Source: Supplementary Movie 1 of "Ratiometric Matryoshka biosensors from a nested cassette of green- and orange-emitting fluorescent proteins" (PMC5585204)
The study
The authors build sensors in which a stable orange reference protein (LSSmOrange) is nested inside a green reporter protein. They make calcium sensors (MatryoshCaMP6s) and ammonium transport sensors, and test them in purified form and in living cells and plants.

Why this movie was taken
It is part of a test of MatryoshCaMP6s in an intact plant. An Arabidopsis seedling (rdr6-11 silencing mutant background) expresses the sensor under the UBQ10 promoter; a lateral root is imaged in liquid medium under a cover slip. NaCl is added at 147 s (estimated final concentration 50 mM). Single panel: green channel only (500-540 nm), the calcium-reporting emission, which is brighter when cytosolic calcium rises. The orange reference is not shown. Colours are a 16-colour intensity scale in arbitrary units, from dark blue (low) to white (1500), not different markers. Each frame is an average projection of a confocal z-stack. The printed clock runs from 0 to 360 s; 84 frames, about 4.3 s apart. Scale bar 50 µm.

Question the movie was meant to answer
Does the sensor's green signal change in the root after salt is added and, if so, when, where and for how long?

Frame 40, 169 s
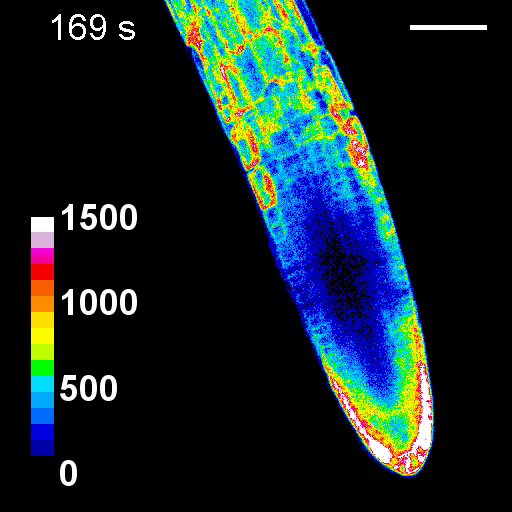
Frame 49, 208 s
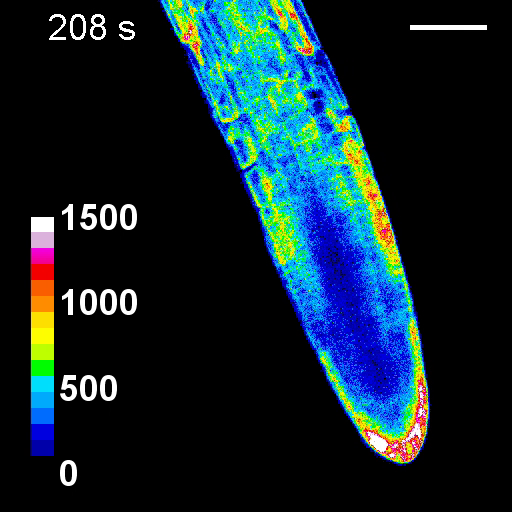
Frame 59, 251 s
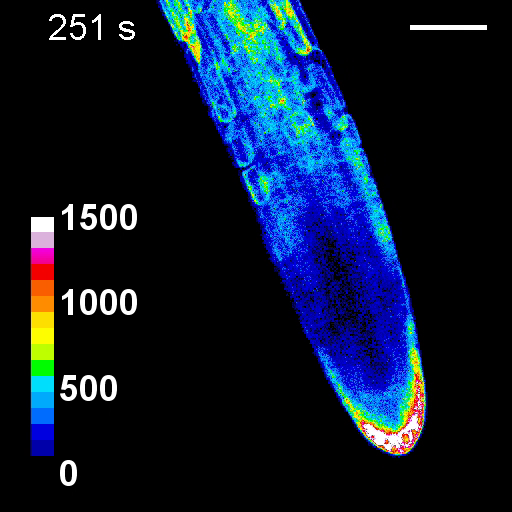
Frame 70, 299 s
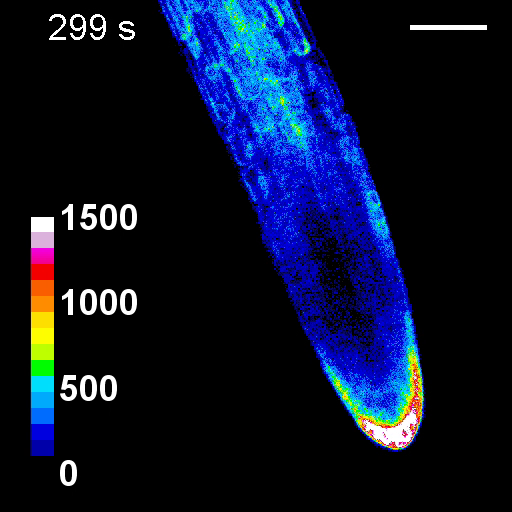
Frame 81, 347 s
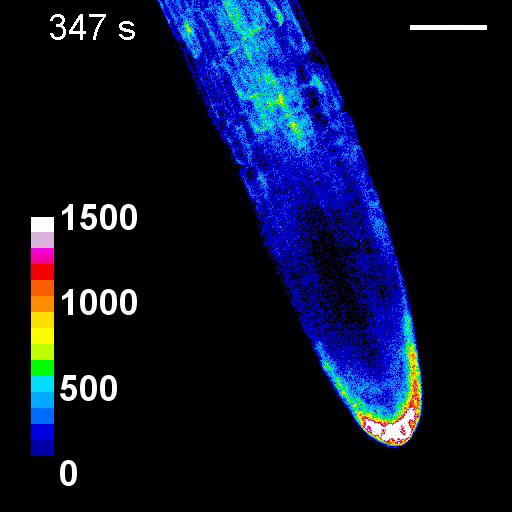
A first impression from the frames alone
The apical cap holds a slow second calcium rise that outlasts the recording. In the frames, separate saturated patches in the apical cap fuse into a crescent between about 208 and 300 s and remain to 360 s, while the meristem and outer elongating cells go dim. The notes give a ratio of about 0.5 before salt, 1.1-1.3 in the first response, then 1.5-1.9 without a rise in the orange reference, so it is not compaction alone. Inference: sustained entry, weak extrusion, damage or a pH change in cells closest to being shed. A two-phase response in one tissue beside single transients elsewhere is unexplained.

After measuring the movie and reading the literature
Salt signal lingers in the root cap tip
In one filmed root, most tissue brightens and fades after salt, but the very tip of the root cap stays bright to the end of the film, and a central patch there takes a second, slower step up about a minute after salt.

The tests that would name the cause, a pH-only control, a mock addition, a viability dye and a second root, do not exist in the published material. What follows is one root of one.

Salt sends a wave of sensor signal through this root. In the meristem it rises and falls, keeping 17% of its rise. The apical cap does not reset: its green/orange ratio goes from 0.62 to 1.3-1.5 within about 20 s, to about 1.85 near 320 s, and is 1.66 and falling at 360 s. All 16 cap tiles end at 1.43 or more. The first reader's numbers hold.

The late rise is not cap-wide: 9 of 16 tiles rise, 6 of them by more than 0.3, and 7 fall. The subapical and left parts reach about 2.3 early and decline, though one left patch climbs until 234 s. A central-distal patch steps from 0.56 to 1.06, holds for about 40 s, leaves that level near 210 s and reaches 1.80 by 281-325 s. The crescent is thus groups of cells converging on one level, which the clipped green display shows as patches fusing.

I find no imaging artefact behind the late step. Orange rises about 40% at once, partly compaction and bleed-through, but is then flat, and its texture is stable (correlation above 0.9). The ratio does not drop where orange is brighter, so the ratio data were not clipped at 1500. A left cap patch fired before salt and recovered within a minute.

The cause is untested. I favour slow-resetting calcium in distal cap cells with late recruitment of the centre (about 55%). The authors exclude pH because calcium should acidify the cytosol, but salt was later shown to alkalinise meristem and elongation-zone cytosol lastingly, and related calcium-free sensors brighten on alkalinisation. Chronic salt acidifies columella, which speaks the other way. Damage is possible: the tip is still retracting and cap cells round up, but orange protein is kept.

The paper's return to baseline is true of its whole-field mean; its panel at 334 s shows a saturated cap, unmentioned in the passages I read. Seedling 3, the other root with a tip, gives no support: its whole-field trace falls below baseline and no post-salt image is shown.

The nearest paper reports late columella salt transients and sustained ATP responses. What is left as new is the two-step time course, in one root.

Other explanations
Cytosolic pH rise, about 22% as main cause of the late step: 50 mM NaCl alkalinises meristem/elongation zone within 1-2 min without recovery in 40 min (PMC9960406), and calcium-free relatives of the sensor have pKa about 8 against about 6 when bound (cyOFP1 versions, Supplementary Table 2), so alkalinisation brightens them. This weakens the paper's exclusion of pH, which assumed acidification. Against: the passages read do not show alkalinisation in the cap, and chronic 75 mM salt acidifies columella (PMC9783886). Untested here. | Damage, tonoplast leakage or death of shedding cells, about 13%: for, the tip retracts about 34 um in all (about 12 um of it after 208 s), brightfield darkens and shows rounded cap cells; against, orange is kept, its texture is stable and the ratio then declines. It could also act through calcium. Untested. | Movement, focus or compaction, about 5% for the late step: probably contributes to the immediate 40% orange rise, but orange is then flat and texture correlates above 0.9. | Display clipping, under 3%: argued against by a constant ratio over orange 890-1266; saturation in single slices cannot be checked. | Slow salt arrival or a mechanical/mock effect, remainder: could explain the delay, not easily the small fast step before it; no mock movie.

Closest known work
Nearest: PMC7503278 (opened, passages): GCaMP3 in columella, with NaCl transients about 12 min after salt and an ATP peak sustained for 10 min. Same: delayed columella salt response, and a capacity for a sustained one. New here, in one root: a small fast step followed by a slow one beginning about 60 s after salt, in a ratio with a flat reference. PMC9871814 (opened, passages): 100 mM NaCl at the root tip raises columella calcium first, 2.5-fold, followed 180 s; no two-step cap course in the passages. PMC9960406 (opened, passages): lasting salt alkalinisation in meristem/elongation zone; supports the pH rival. PMC9783886 (opened, passages): chronic salt acidifies columella; opposes it. PMC7615778 (opened, passages): transient calcium rise and acidification before developmental root-cap death; differs in trigger and duration. PMC10917740 (search opening only): the root cap is needed for halotropism.

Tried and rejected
Display saturation (ratio against orange in white pixels: rejected; per-slice detector saturation not testable). Tissue sliding through a fixed window (tip registration, orange texture, percentiles: rejected from frame 39 on; before salt the match is 0.32). Compaction as cause of the late step (orange flat: rejected; likely part of the first step). A cap-wide second rise (rejected: 31% of cap pixels rise by >0.4, 20% fall by >0.4; 9 of 16 tiles rise, 7 fall). Selection bias: the patch was chosen for being low early; answered by tiles on a fixed grid (1.07 to 1.74, 1.10 to 1.81, 1.13 to 1.86) and by the rising 5th percentile. Cellular identity (columella or outer cap) could not be settled from averaged projections. Not run: pH control, mock, viability, second root (no data).

